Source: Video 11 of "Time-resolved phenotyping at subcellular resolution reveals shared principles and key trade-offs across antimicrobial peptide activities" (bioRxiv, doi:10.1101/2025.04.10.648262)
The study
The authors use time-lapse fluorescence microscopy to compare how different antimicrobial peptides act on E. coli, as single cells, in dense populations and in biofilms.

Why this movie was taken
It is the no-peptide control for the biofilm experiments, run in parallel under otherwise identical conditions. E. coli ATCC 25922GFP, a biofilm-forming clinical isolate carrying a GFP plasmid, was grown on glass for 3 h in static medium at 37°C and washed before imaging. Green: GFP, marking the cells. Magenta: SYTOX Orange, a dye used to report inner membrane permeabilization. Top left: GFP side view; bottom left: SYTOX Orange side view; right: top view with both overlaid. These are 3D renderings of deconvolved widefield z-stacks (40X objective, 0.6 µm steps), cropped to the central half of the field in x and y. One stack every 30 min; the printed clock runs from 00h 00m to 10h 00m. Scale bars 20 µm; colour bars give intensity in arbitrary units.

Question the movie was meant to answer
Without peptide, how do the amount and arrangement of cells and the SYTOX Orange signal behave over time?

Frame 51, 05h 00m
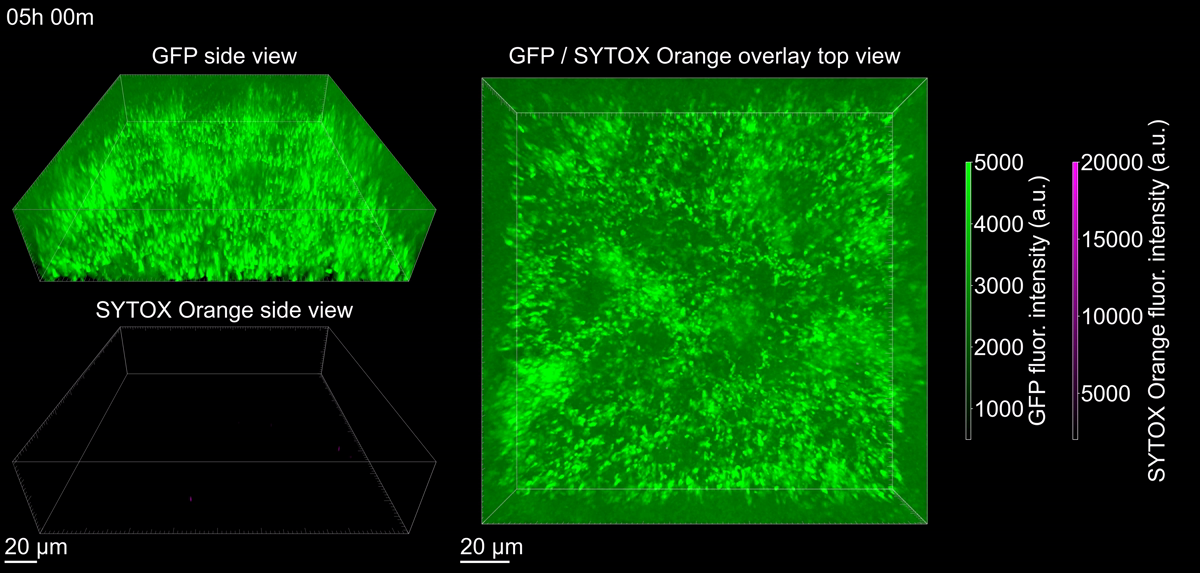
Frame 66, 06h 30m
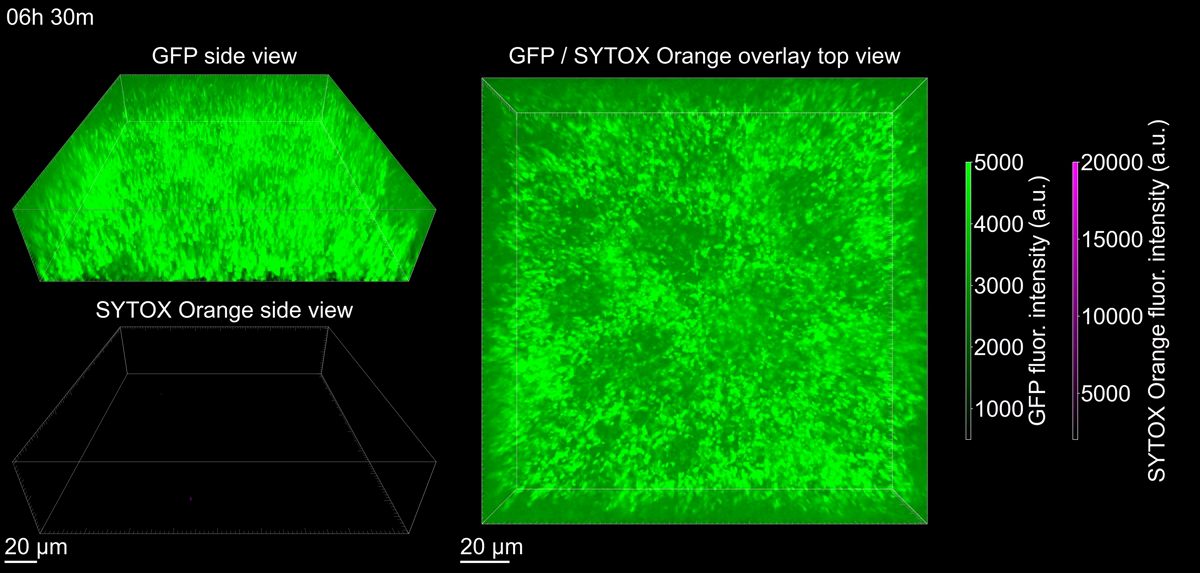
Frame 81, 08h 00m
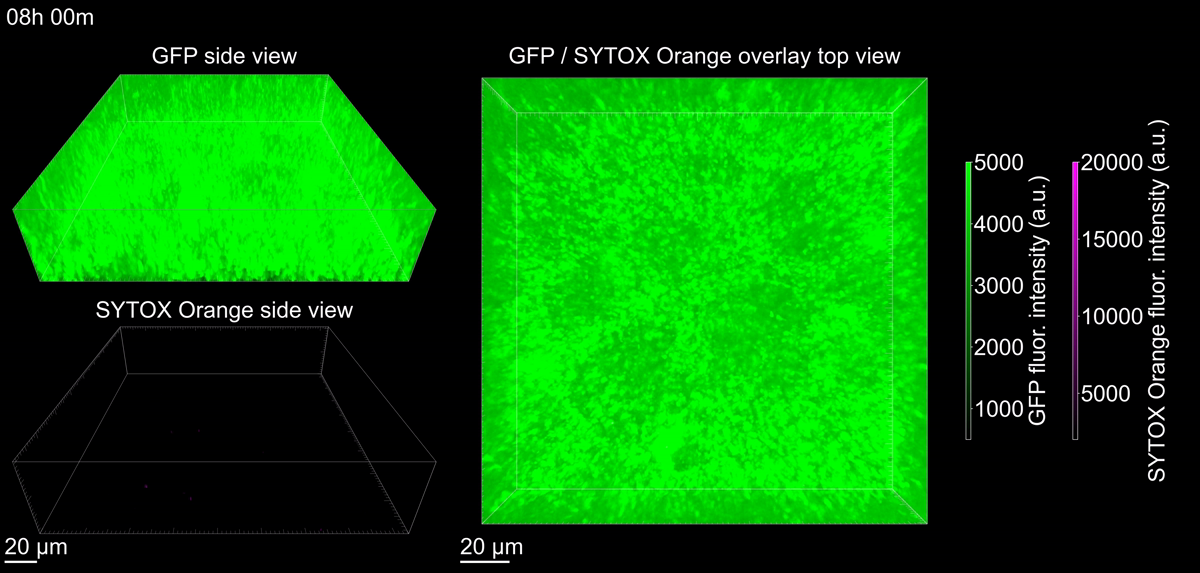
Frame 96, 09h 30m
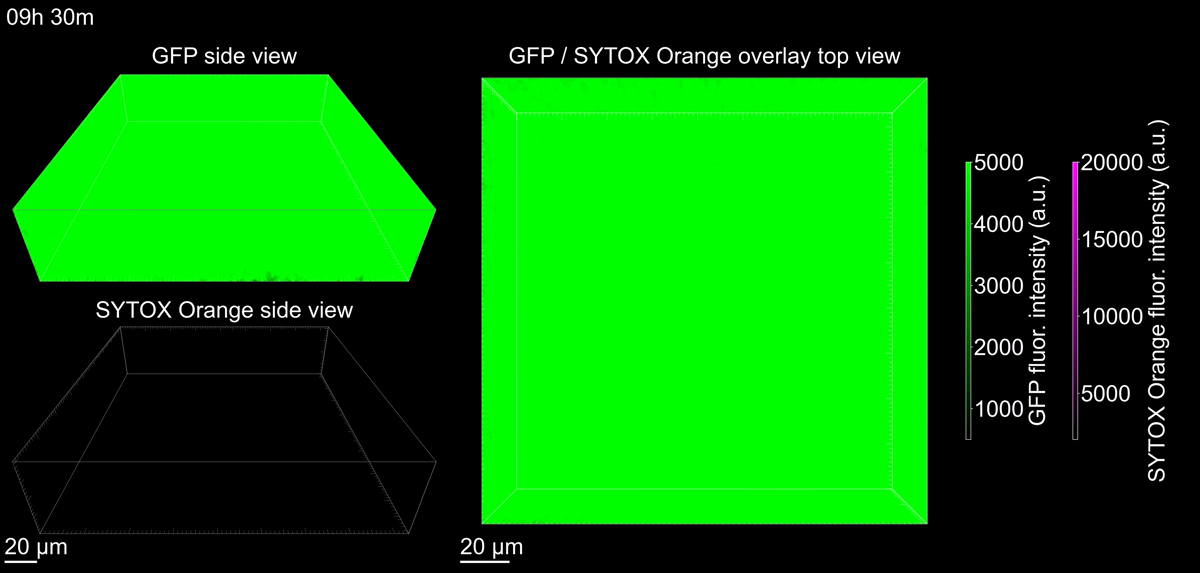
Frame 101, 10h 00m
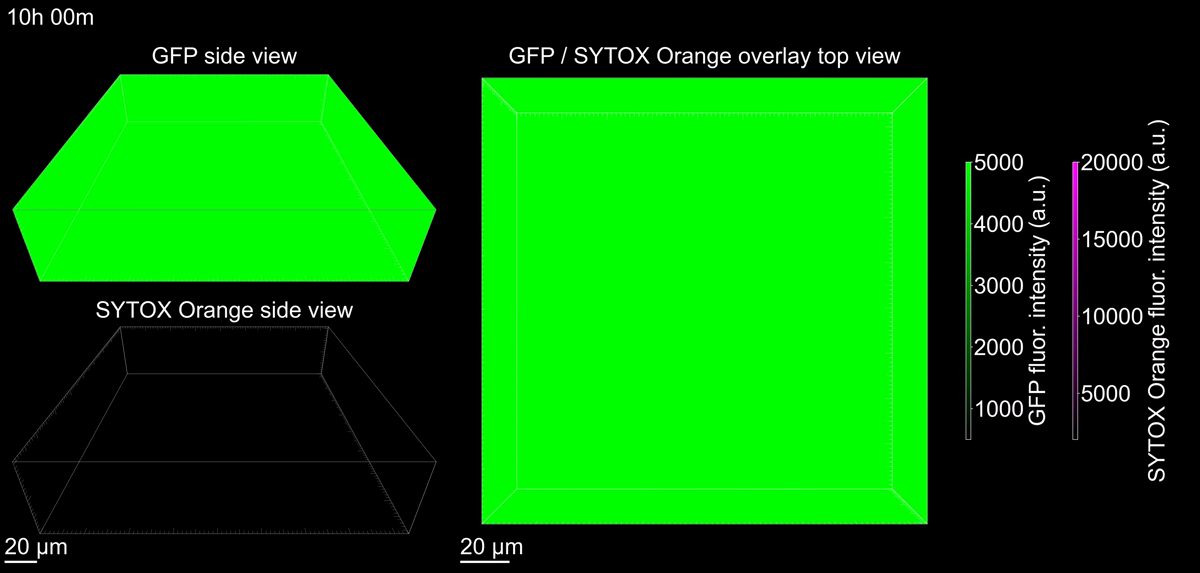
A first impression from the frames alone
The first microcolonies leave a long-lived negative footprint that later bright cells do not fill. Seen: microcolonies at 2 h to 2 h 30 min dim and are lost in haze at 3 h 30 min. Their outlines then return as areas poor in bright cells from about 4 h 30 min, while the glass around them fills, and traces last to 9 h. Simple models predict the opposite, with early colonies staying the densest and brightest places. Inference: the pioneers may stay as oxygen-starved, slow or plasmid-free cells whose occupied ground or matrix keeps newcomers off, or cells may have left behind a matrix sheet that resists settlement. Either way, early and late settlers would divide the surface between them, and GFP would under-report the oldest biofilm.

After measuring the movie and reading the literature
Early colony sites stay dim under later growth
When an E. coli biofilm is overrun by later cells, the places where the first colonies sat stay poorer in bright cells for hours, so green fluorescence partly reverses the early map; why is not yet known.

First, what could not be tested. The movies are projections at display gamma, so no plane-by-plane check of the colony sites was possible; there is no oxygen-independent or membrane stain, no labelled latecomers and no matrix mutant. The cause is therefore open.

The reversal itself is clear. Colonies present at 2-2.5 h dim, are lost in haze at 3.5 h, and return as areas poor in bright cells. The 2.5 h map correlates -0.37 with 4.5 h and -0.60 with 7.5 h, far outside moved copies of the same map. Inside the old outlines, bright-cell density is about 0.4 of that outside at 5-6 h, against 1.00 +/- 0.12 for moved masks. Fourteen of 15 colonies are below their surroundings at 5 h and 15 of 15 at 6 h, but only 10 of 15 at 4 h. A fixed spot threshold gives a milder deficit, and mean brightness is only 8-15% lower. These sites are depleted, not empty. The pattern fits best at the scale of the glass.

The reversed map appears in 5 of 5 overgrowing fields, counting the main movie, more weakly in the others. It is absent in the one movie opened without overgrowth, Bac7. One field each is not replication.

The one field with matrix dye helps. Where early colonies stood, matrix signal stays about twice that of the surroundings while later GFP is lower there. This fits the first reader's idea of occupied ground. Yet matrix and GFP at the same moment are clearly opposed only from about 6.5-7 h, not at 5-6 h, and the GFP deficit is 4-6%. Association is all it shows.

Dim founders that stay would look similar; fine texture supports continuity only to about 4.5 h. Optical hiding is not excluded: spots inside are somewhat dimmer, and the background inside is lower by 6-10 display levels from 6 to 8 h. It was not lower at 4-4.5 h, when bright cells were already scarce, so I rank this third.

The authors report that cells disperse and leave the matrix intact, but Figures 6 and S9 jump from 2 to 9 h and plot whole-volume totals. The nearest paper I opened shows E. coli biofilm admitting added cells poorly and only at its surface; GFP under-reporting of old biofilm is also known. What remains new is the reversed map left by early colonies after dispersal. It is a modest new case of a known kind, with a practical caution that GFP after overgrowth may under-report the oldest sites.

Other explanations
(a) Founders remain and exclude others by volume, but are dim through low oxygen, dilution by growth, or plasmid loss after the wash into medium without ampicillin: about 25%. For: colonies dim from core mean 157 at 1 h to 91 at 3 h; fine texture inside carries from 3 h to 4.5 h (rho 0.18, null 0.00 +/- 0.03; outside 0.02). Against: texture link is about gone by 5.5 h (0.06 +/- 0.04 null spread), and 2 h texture has no link to 4.5 h (-0.01); the authors say cells leave. (b) Optical hiding of bright cells by colony or matrix (widefield, projected, deconvolved with refractive index 1): about 12%. For: spots inside are dimmer (205 vs 243 at 5 h); the 10th-percentile floor is lower inside later (134 vs 140 at 6 h, 160 vs 168 at 7 h, 192 vs 202 at 8 h). Against: floor is not lower at 4 h (93 vs 88) or 4.5 h (93 vs 93) and hardly at 5 h (109 vs 112), when spot density is already 41-61% down. (c) Cells prefer bare glass, without active exclusion by matrix: about 5%. (d) Drift, chance overlap or centre-edge bias: about 3%; nulls and scale test speak against them. Saturation and gamma change the size of the contrast, not its sign.

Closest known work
Nearest opened: PMC8346279. Planktonic E. coli added to curli-bearing biofilm colonise 'not at high efficiency', stay on its outer surface and cannot enter. Same: resident biofilm admits newcomers poorly. Differs: 62 h flow biofilm and labelled invaders; no overgrowth by the biofilm's own later cells. PMC6037777 (opened): GFP in E. coli biofilm departs from biomass after about 5 h as oxygen falls; no footprint of early colonies. PMC5050211 (opened): static E. coli biofilm, curli expression in dense structures, flagellin in sparse regions; no succession on the same sites. PMC2654510 (opened): P. aeruginosa keeps Psl-enmeshed walls at dispersal, and Psl is proposed to recruit cells, which is the opposite effect. Abstract only: PMC10746223 (voids after dispersion), PMC3646849 (E. coli colonisation resistance). Left as new: the reversed map over early colonies after dispersal, in 5 of 5 overgrowing fields, and its overlap with lasting matrix in 1 of 1 stained field. Searches were keyword-limited, so absence in print is not established.

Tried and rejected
Video 10 was first analysed with a crop running past the box floor and showed no footprint; frame-line detection exposed the error, and a check replaces those numbers. My first hand-in quoted 0.94 and 0.80 for 2.5 h against 3 and 3.5 h; the correct values are 0.87 and 0.09. Persistence of founders was not shown: fine texture is lost after about 4.5 h. Spot ratios from 8.5 h in a check are unusable (saturation). In the control, the SYTOX side view does not change (2.07-2.09), giving no sign of dye-positive dead cells at these sites. 'Not filled' was rejected: about 4-7 spots per 1000 px remain.

